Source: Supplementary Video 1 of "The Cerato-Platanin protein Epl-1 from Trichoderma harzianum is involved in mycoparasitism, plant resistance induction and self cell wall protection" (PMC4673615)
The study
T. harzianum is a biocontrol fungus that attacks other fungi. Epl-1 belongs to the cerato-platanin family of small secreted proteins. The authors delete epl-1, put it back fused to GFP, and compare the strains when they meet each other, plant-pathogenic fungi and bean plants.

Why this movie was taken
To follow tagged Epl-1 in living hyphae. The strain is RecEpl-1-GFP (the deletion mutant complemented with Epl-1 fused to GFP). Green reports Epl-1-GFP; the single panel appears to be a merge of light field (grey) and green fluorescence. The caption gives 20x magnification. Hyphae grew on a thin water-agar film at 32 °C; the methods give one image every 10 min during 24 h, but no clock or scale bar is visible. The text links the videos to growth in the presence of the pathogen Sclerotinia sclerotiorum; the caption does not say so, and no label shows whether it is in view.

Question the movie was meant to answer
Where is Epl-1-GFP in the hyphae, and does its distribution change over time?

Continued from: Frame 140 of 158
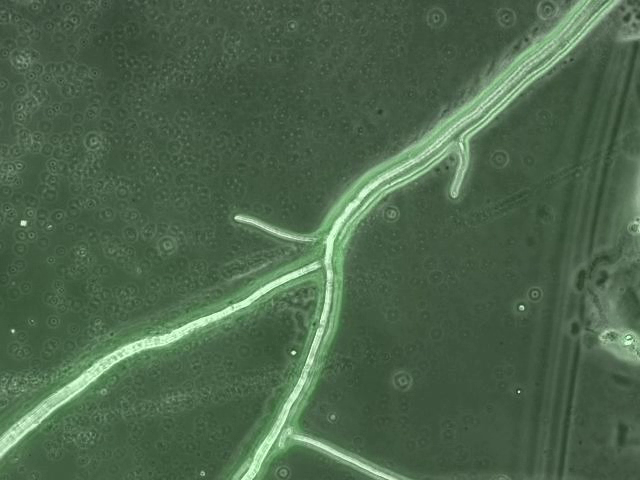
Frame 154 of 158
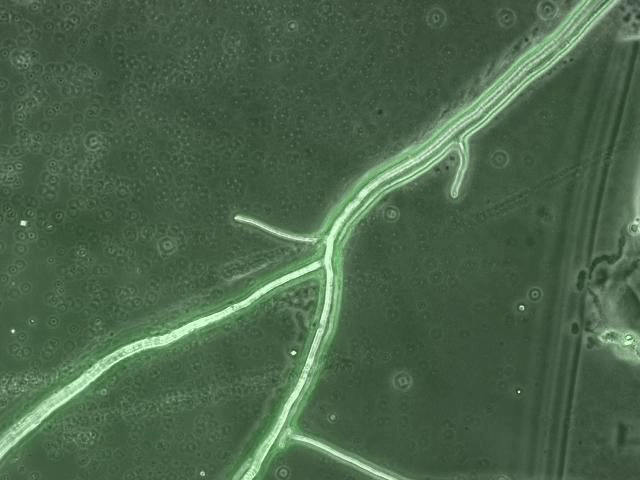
The older hyphae enter a fourth drainage after the fourth swelling peaks. The fringe stays broad for roughly the first 70 to 90 minutes of this 140-minute interval, if the 10-minute spacing holds. It then draws in, and the fork's granules and the beaded outline beyond the scratches sharpen.

The bundle's outer hypha does not recover. Fine lengthwise lines separate again at the bundle's outer side, but in the inward position they took after the collapse, and the stretch beside the left arm stays missing. The lines that come and go with the film are those of the remnant and its neighbour, while the loss of the hypha's width persists through a whole wetting cycle. The lower-left arm's bright body slims, mostly near the end; modest water loss from these intact cells is possible, but altered phase halos could produce the same slimming.

Epl-1-GFP returns to narrower lines along the same margins, without a new site or outward cloud. A retained wall or cell-periphery pool still fits best, though cytoplasmic protein is not excluded. Both free tips remain stationary and capless after about 25 hours, slightly beyond the stated 24, so the true interval may be shorter.

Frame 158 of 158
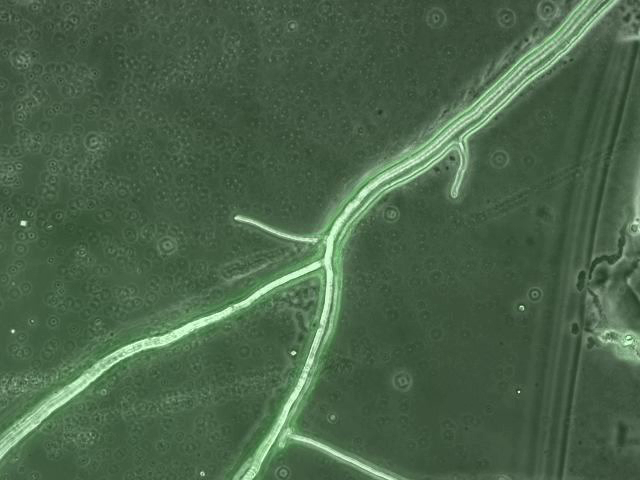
The fourth drainage continues to the end of the movie, slowly and without abrupt change. Over about 40 minutes, if the 10-minute interval holds, the fringe draws in along the upper bundle and both arms, while the fork's granules become clearer. The lower-left arm's bright body slims a little more; modest water loss could do this, but so could changing phase halos. The bundle's outer hypha ends flattened along the whole length in view.

Epl-1-GFP stays along the remaining hyphae and the bundle's margins, with a weak fringe beside the lower-left arm. Across the whole movie, no tip or branch base gains a lasting accumulation. Most visible variations follow the film or whole-field brightness steps; the one lasting change is the outer edge of the signal, which moved inward with the collapsed hypha. A stable wall or cell-periphery pool fits best, though the merge cannot exclude cytoplasmic protein, balanced turnover or secretion too dilute to see. Both free tips end where they began, so the movie says little about how Epl-1 is delivered during active growth, and without an identifiable Sclerotinia, nothing about its response to a pathogen.

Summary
Hyphae grow at their tips, and secreted proteins such as Epl-1 generally travel there in vesicles, then remain in the wall or enter the medium. Here neither free lateral tip advanced in 158 frames (about 26 hours at 10 minutes per frame, so the true interval may be shorter), and no new branch emerged. Epl-1-GFP stayed along the same hyphae and their margins.

Much of the visible activity was wetting and drying. A fringe around the older hyphae, probably water, swelled four times (frames 1–11, 47–57, 96–110 and 126–145) and drained after each (about 20–46, 58–95, 111–125 and 148–158), at nearly the same time along the bundle and the arms.

One change outlasted these cycles. From frame 99 to 111 (about 2 hours), as the film rewetted after the longest drainage, the bundle's outer hypha and its continuation beside the left arm flattened stretch by stretch, each in a single step: frames 99, 102 (two separate stretches), 103, 107 and 111. It never regained its width, although lines along its remnant came and went with the film.

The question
The movie answers partly. Epl-1-GFP signal follows the hyphae along their length, strongest along many margins, in frames 1, 38, 99, 121 and 158. It forms no lasting cap at the tips and no accumulation at branch bases. No septal pool is resolved at 20x; in the companion 40x video of the same hyphae, small spots brighten at the ends of the first failed compartment only as it and its neighbour fail. A wall or cell-periphery pool fits best, because the signal moves inward with the collapsing hypha and no cloud leaves it, but phase-bright edges in the merge prevent separating wall from cytoplasm. Its overall pattern hardly changes; local differences follow the film or the collapse. Signal strength cannot be compared over time, because the whole field shifts in single steps at frames 28, 49 and 112. Secretion is not resolved, because the weak fringe could be scattered light. Without visible growth or an identifiable Sclerotinia, delivery to growing tips and response to the pathogen remain untested.

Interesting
First, one hypha fails in discrete lengths while its neighbours persist; comparing drained frames 95 and 125, the bundle's GFP signal ends a fifth to a quarter narrower. The sharp ends suggest that septa confine each failure, and in other ascomycetes septal pores are plugged beside wounds (PMC10023807). Two separated stretches fail together before the one between them, so damage does not simply pass from neighbour to neighbour. I am sure of the collapse, but not of death or cause; drying damage and rewetting shock are both possible. A viability dye, a septum stain and controlled humidity would test this.

Second, the fringe cycles reversibly and almost in step everywhere, filling faster than it drains. Chamber humidity probably drives a water film; exudation or changing hyphal height is possible. I am moderately confident it is water, since distant particles stay equally sharp. Logging humidity and temperature alongside z-stacks, with a dye in the film, would distinguish these.

Third, both free tips stay still throughout while Epl-1-GFP persists. The protein may be retained without local growth, or slowly replaced. I am sure of the arrest in view, unsure of its cause. Photobleaching recovery, separate fluorescence channels with a wall stain, and an unilluminated control would test turnover, location and light stress.

